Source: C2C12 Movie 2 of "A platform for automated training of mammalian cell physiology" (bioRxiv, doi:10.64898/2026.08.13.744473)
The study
The authors build a device that delivers timed pulses of drugs or other chemicals to mammalian cells in microfluidic chambers, films them with a moving fluorescence microscope inside an incubator, and analyses single cells over the experiment.

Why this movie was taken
It is one of three replicate chambers of a pre-scheduled (open-loop) experiment. C2C12 mouse myoblasts stably express the cytoplasmic calcium sensor GCaMP6f (shown in grey, brighter when calcium rises; blue excitation, 10X objective). Medium is perfused throughout. After 10 to 15 min of normal medium (the paper gives both), cells get three trains of five pulses of 5% DMSO, each pulse 2 min followed by 8 min of normal medium, with 30 min of extra rest between trains. Single panel, no clock or scale bar. The stated imaging interval is 21 s, but many frames in the file are duplicates, so time per frame is unsure. The movie is downsampled to 10% of original size; if that is linear, one pixel is about 5.6 µm and the field about 2.5 mm.

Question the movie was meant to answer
Does GCaMP6f fluorescence in individual cells change during the experiment, when, in which cells, and does any change differ between pulses or trains?

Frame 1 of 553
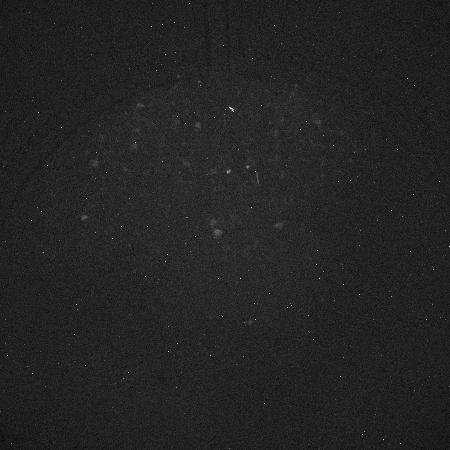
The C2C12 myoblasts, proliferating precursors of skeletal muscle, are in normal medium and at rest, with cytoplasmic calcium apparently low in nearly all of them. Myoblasts in general hold free calcium near 100 nM: SERCA pumps load it into the endoplasmic reticulum and plasma-membrane pumps expel it, so release through IP3 receptors or entry through surface channels can raise it within seconds. GCaMP6f dims when calcium-free and brightens when calcium-calmodulin binds its M13 peptide, which fits the barely visible population here.

Only a dozen or so cells, mostly in the upper and central chamber, stand out as soft, faint patches. They may express more sensor, be rounded and thicker, or have higher calcium; one frame cannot separate these. Many more cells could be present but below detection. The scattered pinpoints are too small and sharp to be cells and probably come from the camera. The brightest sliver is probably debris, but the thin fibre in the centre, some 50 to 60 µm long, could be a spindle-shaped myoblast or two cells end to end.

The coming 5% DMSO adds roughly 0.7 osmolar of a membrane-permeant solute, so cells should shrink briefly, then swell back at washout, while DMSO also perturbs membranes. In astrocytes DMSO releases stored calcium (PMC10706453). Repeated pulses test whether these myoblasts respond, and whether stores or signalling tire and recover during the longer rests.

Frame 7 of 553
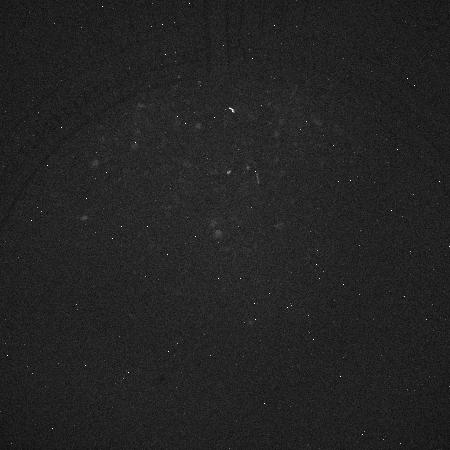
Most myoblasts settle from a slightly raised starting signal, and at least four fire brief calcium transients without any drug. At about 21 s per frame, this is still within the normal-medium baseline. The upper-right cell flares at frame 2, the far-left cell at frame 3, and the compact central object, probably a rounded cell, together with the upper cell of the central pair at frame 4. Each flare lasts a single frame. The whole field is slightly lighter at frame 4, but far too little to explain these flares, and the debris sliver stays constant, which argues against a lamp fluctuation.

Such spikes probably reflect short IP3-receptor release or calcium entry, cleared by SERCA and plasma-membrane pumps. Sampling this coarse could miss the true peaks. Meanwhile the broader cells lose roughly 10 to 30% of their signal by frame 7, and the spot beside the thin fibre loses about a third, while the sliver does not. The two replicate chambers also start bright and fall, and one has isolated cell flares at the same moment. The clustering therefore suggests a shared reaction to the onset of light or flow more than independent spontaneous firing, though reversible bleaching could contribute to the slow fall. Any DMSO response must be judged by its timing and synchrony across cells.

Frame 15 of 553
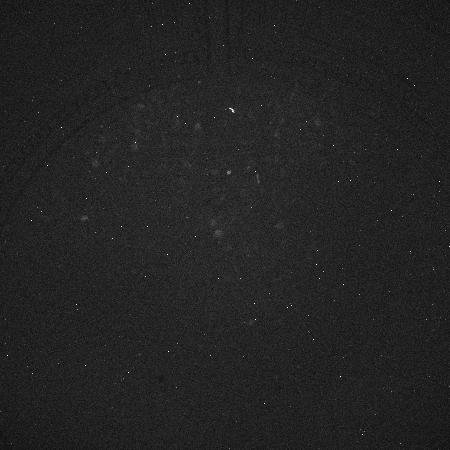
The myoblasts remain quiet: the visible cells hold nearly steady, low GCaMP6f signals, with no cell flaring and no coordinated calcium rise. At the nominal 21 s per frame this is about five minutes in, still before the first DMSO pulse, so the quiet fits undisturbed perfusion.

The clearest change is in one small cell-like spot just above the thin fibre. Its signal has fallen smoothly since the film began and drops by nearly half again between frames 7 and 15, to little above background. Its neighbours, including the compact object and the pair of cells below it, now keep their brightness, so general bleaching or lamp drift is an unlikely cause. The decline takes minutes, with a time constant of about eight frames, far slower than the one-frame spikes seen earlier. It may be the slow recovery of a cell that began with high calcium, but a cell losing sensor, bleaching or loosening from the floor would look the same.

The earlier spikes do not visibly recur, so they do not look like regular oscillations, although short events could fall between frames.

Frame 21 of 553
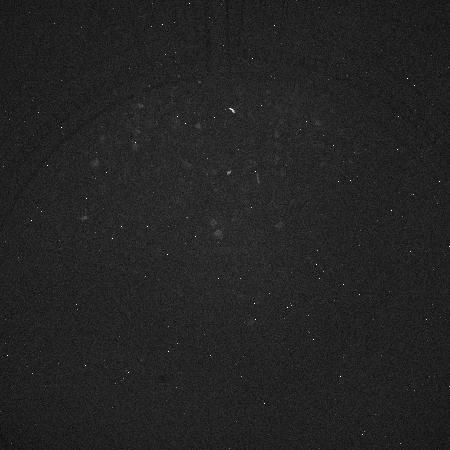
The myoblasts stay at rest: no cell flares, and GCaMP6f reports no shared calcium rise. At the nominal 21 s per frame this is about seven minutes in, still before the first DMSO pulse. The pair of cells below the compact object, their neighbour to the side and the faint cells in the upper chamber all keep nearly the same signal, varying only within frame-to-frame noise. Leak from the stores and entry across the plasma membrane are therefore probably balanced by SERCA and plasma-membrane pumps, although changes too small or brief for this imaging would be missed.

The compact object shifts slightly in outline, but the probable debris sliver does too, so small focus or stage movements explain this better than cell shape change. Neither early spike visibly recurs, and the spot that faded beside the fibre does not clearly return. This steady stretch gives a useful baseline: a DMSO response should appear as a change across many cells.

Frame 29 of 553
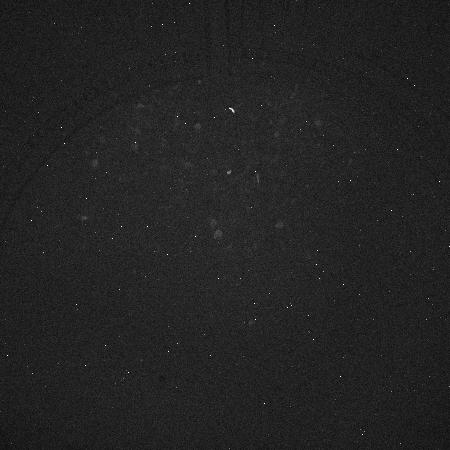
The myoblasts are still at rest: GCaMP6f reports no shared calcium rise, and the pair of cells below the compact object, their neighbour to the side and the faint upper cells end the interval with nearly the signal they began with. At the nominal 21 s per frame this is about ten minutes in, so the first DMSO pulse could be about to start or still several minutes away. The quiet therefore cannot yet be read as a failure to respond.

The compact object is the exception. Its whole signal rises by about 80% for one frame, at frame 22, and is back to its usual level by frame 23, while the debris sliver and its neighbours stay unchanged. A focus or stage shift would have altered them too, so this is probably a second brief calcium transient in the same rounded cell that flared at frame 4. Some myoblasts, then, can fire alone in normal medium. At frame 24 every cell and the sliver dim together for one frame, which is optical and not a calcium change. The steady signal of the broader, softer cells remains the safer baseline for judging DMSO.

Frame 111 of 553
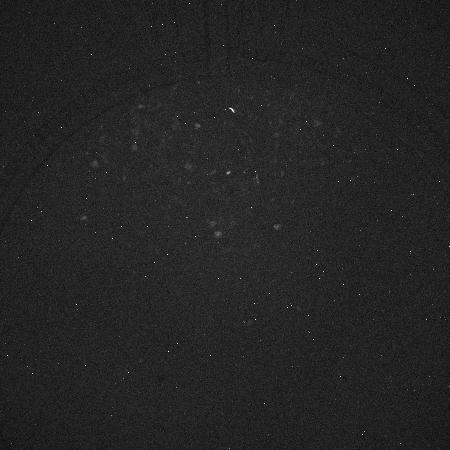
The myoblasts answer a regular external rhythm: GCaMP6f brightens across the chamber five times, near frames 32, 50, 68, 86 and 104, with quiet between. Evenly spaced, population-wide rises fit the five DMSO pulses of train one. If so, 18 frames span the 10-minute period, or about 33 s per frame here, not 21 s. The same five rises occur at matching frames in both replicate chambers, so chance firing is excluded, although no drug-free chamber is shown.

Two components are visible. A few cells fire a sharp spike: the far-left cell at all five pulses, and the upper cell of the central pair at the last four, strongest at frame 68. These are mostly over in a frame or two, as expected for store release or entry that pumps then clear. The rest, including cells too faint to see singly, rise together by roughly a third, stay up for three or four frames, about the length of a pulse, then fall. The pair's lower cell shows mainly this slower form and peaks two or three frames late.

The first rise is the weakest, and the debris sliver does not follow the pulses, so lamp surges are unlikely. The thin fibre brightens with them, so it is probably a cell. Resting signal creeps up by about a fifth since frame 29 while the chamber edge sharpens, so focus may explain that drift.

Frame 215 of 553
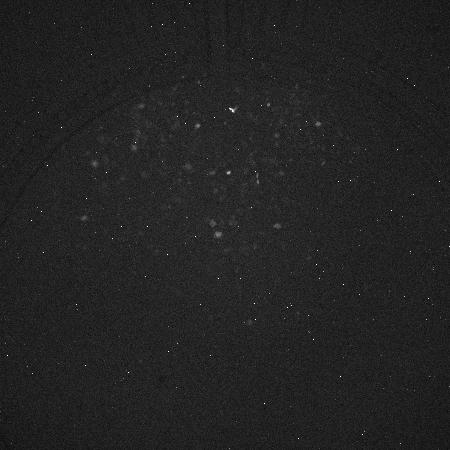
The myoblasts rest for about 75 frames, then respond to two more pulses. From frame 112 to about 182 the population holds a steady, low GCaMP6f signal; the thin fibre's upper end flashes alone near frames 120 and 134, so at least one cell can fire without the shared rhythm. Nearly all visible cells then brighten at frames 183 to 188 and again at 211 to 216, 29 frames apart, or about 10 minutes at 21 s. These fit the first two DMSO pulses of train two after the long rest, with frames now coming faster than in train one.

Each response has a sharp start and a flat top. The upper-left cell flares first, at frames 183 and 211; the far-left cell, the compact cell and the pair's upper cell spike at 184 and 213, and the pair's lower cell peaks about two frames later. This order runs from the upper chamber down, so the arriving DMSO front probably sets much of the staggering. The spikes fade within a frame or two, as calcium pumps would produce, but the general rise of about a third persists for roughly six frames, close to the 2-minute pulse. It ends with washout more than with a cell's own clearance.

The chamber edge and debris sliver do not change with these rises, so focus and lamp are poor explanations. Responses are no weaker than in train one.

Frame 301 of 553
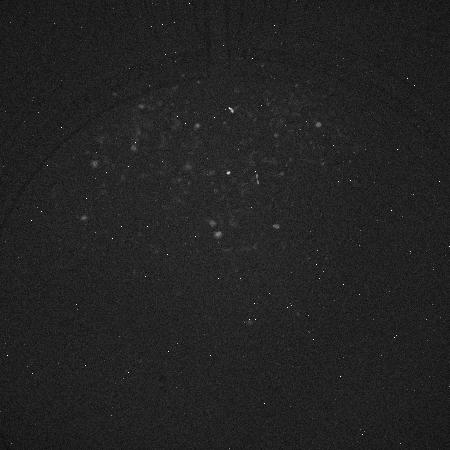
The myoblasts respond three more times, at frames 240 to 245, 268 to 273 and 297 to 302, returning to low GCaMP6f between. With the two earlier rises these make five at 28 to 29 frames, or 10 minutes at 21 s, so they fit pulses three to five of train two.

The two-part shape repeats. On the leading edge, individual cells spike: the upper-right cell gives its largest response of the film so far at frame 240, the far-left cell spikes at 241, 269 and 298, and a small cell near the right edge of the group at 240 and 297. Within about a frame the broad population has risen by about a third and stays up for five or six frames. Frame 273 catches the end of one such rise and frame 301 the late part of another, which is why far-left has faded there while the central pair is still bright. Different cells therefore combine a brief spike, probably calcium release or entry soon pumped away, with a sustained rise lasting as long as DMSO is present.

Spike heights vary from pulse to pulse, partly because a frame every 21 s samples a short peak unevenly. The sustained rise is as large at the fifth pulse as at the first, so stores or signalling show no obvious tiring within the train.

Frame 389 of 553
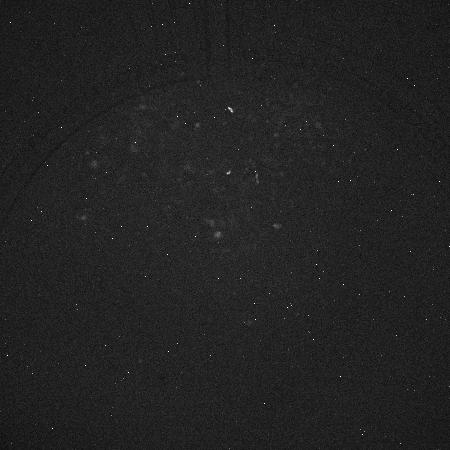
The myoblasts are back to low calcium and stay there: from about frame 304 to 389 GCaMP6f reports no shared rise, over roughly 30 minutes at 21 s. Five rises had just been completed, so this fits the 30-minute rest after train two, with normal medium flowing. It does not show a loss of response. The upper-right cell, the far-left cell and the central pair all hold steady, as expected once the earlier calcium has been cleared and no stimulus is present. Both replicate chambers are silent as populations over the same frames.

One cell breaks the silence. The upper end of the thin fibre flashes alone near frames 316, 321, 325, 376 and 380, each time for about one frame and to three or four times its resting signal. Its neighbours and the debris sliver do not follow. This is probably spontaneous store release in an unusually excitable myoblast, and it supports reading the fibre as cellular. The contrast is useful: solitary firing continues during the rest while the chamber-wide response disappears, so the shared rises are tied to the pulses and not to a general rhythm of the culture.

The population's resting signal and the chamber edge are nearly unchanged through the interval, so focus loss and bleaching are small here.

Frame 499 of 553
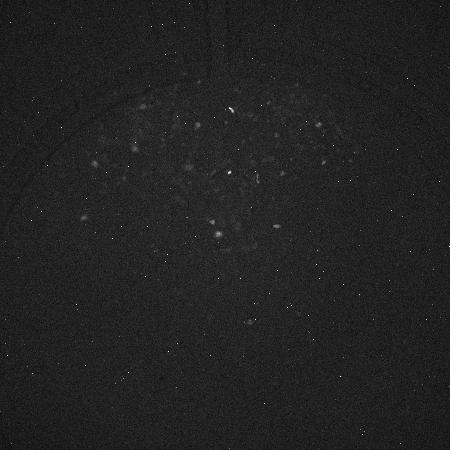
The myoblasts respond again after the rest, four times in a row: GCaMP6f rises across the chamber at about frames 411 to 415, 439 to 444, 468 to 472 and 496 to 501. The gap since the last rise is 114 frames, or 40 minutes at 21 s, exactly the scheduled 10 plus 30, so these fit pulses one to four of train three. The earlier silence was rest and not exhaustion.

At frame 411 the upper-left cells, the upper-right cell and the small cell near the right edge flare first; the far-left and compact cells peak at 412, and the central pair later. This again follows a front moving down the chamber. The spikes last one or two frames, 20 to 40 s, which fits rapid release or entry followed by pumping. The broad rise of about 40% lasts about as long as the pulse, roughly 2 minutes, and falls within two or three frames afterwards. Frames 471 and 499 fall inside it. It is no smaller than in train two, and one cell in the sparse lower chamber joins at frame 442 with its strongest response yet.

Summed over whole cells the signal still rises, and their apparent size hardly changes, so osmotic shrinkage concentrating the sensor cannot explain it alone. Calcium is probable, though DMSO might also brighten GCaMP6f directly. The fibre's upper end again fires alone, near 393, 433 and 458.

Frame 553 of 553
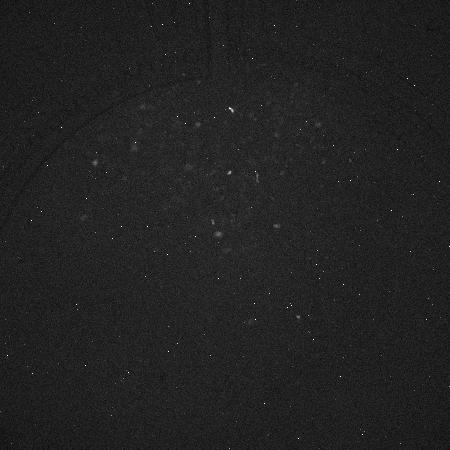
The myoblasts give one more shared response, then return to rest for the last 23 frames. GCaMP6f brightens across the chamber at frames 525 to 529, the fifth rise on the 28-frame rhythm, so it fits the last pulse of train three. The far-left cell, the compact cell and the thin fibre spike at 525; the pair's upper cell peaks at 527, and its lower cell and the upper-right cell are bright at 529. Most cells fall by 530 to 532. Brief spikes on the leading edge and a sustained rise during the pulse are thus repeated, with calcium release or entry and pump clearance the likely basis of the spikes.

The fifth response is as large as the earlier ones in this train, so repeated 2-minute exposure shows no obvious exhaustion. No further pulse is scheduled, and the closing quiet fits that.

Some firing escapes the rhythm. The fibre's upper end flashes alone at 537, 541 and 546, and a small cell in the sparse lower chamber brightens at 547 to 548 and again at 552 to 553. These are probably spontaneous calcium transients, or late reactions to washout in a few cells. They are far rarer than pulse-locked spikes and involve single cells, so they do not blur the population response.

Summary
These C2C12 myoblasts keep cytoplasmic calcium low at rest and brighten 15 times, in three groups of five, near frames 32 to 104, 184 to 298 and 412 to 525, matching the DMSO trains. The two replicate chambers brighten at the same frames. Each response has two parts. Some cells fire a sharp spike of one or two frames as DMSO arrives; the whole population, including cells too faint to see singly, rises by about 30 to 40% and stays up for as long as the pulse, then falls. Upper cells respond one to two frames before lower ones, so the solution front probably sets much of the staggering.

Rises are 28 to 29 frames apart in trains two and three, 10 minutes at 21 s, and stay up five to six frames, about 2 minutes. In train one both spacing and duration are about a third shorter in frames, so frames there were probably about 33 s apart.

The spikes fit calcium release or entry followed by SERCA and plasma-membrane pumping. In astrocytes DMSO likewise gives fast and sustained calcium rises, the fast one abolished when stores are blocked (PMC10706453). The source here is not tested.

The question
Answered for timing, partly for cells and cause. GCaMP6f fluorescence changes at all 15 pulses and the long rests have no shared rise. The far-left cell spikes at every pulse; the compact cell, the thin fibre and the pair's upper cell do so at most. About 20 candidate cells spike at two or more pulses, while some 130 of 326 bright spots show a clear average response; the others are too faint to judge.

Pulses within a train are similar. The sustained rise grows slightly across trains, about 0.30, 0.34 and 0.40 of resting signal here, with the same trend in both replicates, so there is no exhaustion. Train one is sampled more sparsely, so its value is less secure. Spike height varies without a steady trend. DMSO delivery is not marked and no vehicle-free chamber is shown, so causation is inferred.

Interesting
First, the spike and the sustained rise may differ in cause. The sustained part is nearly uniform, follows the pulse duration, and appears in signal summed over whole cells without a clear size change, so concentration by shrinkage alone is unlikely. Calcium or a direct DMSO effect on the sensor remains possible; DMSO brightens the dye Fluo-4, and below 10% it let almost no calcium into hamster cells at short times (PMC3404987). Moderate confidence. Test with a calcium-insensitive fluorescent protein, calcium-free medium and an osmolarity-matched solute.

Second, a few cells spike reliably while most show only the sustained rise. Store content, receptor level or sensor expression may differ. High confidence in the difference, low in the cause; short spikes are also missed between frames. Test with faster imaging and SERCA or IP3-receptor block.

Third, some cells fire off schedule. Four flare at frames 2 to 4 while cells in all three chambers start bright and settle, which may be a reaction to light or flow onset. The fibre's upper end fires alone at least ten times, including in the rests, probably as spontaneous release. Moderate confidence. Test with drug-free chambers while varying light and flow.

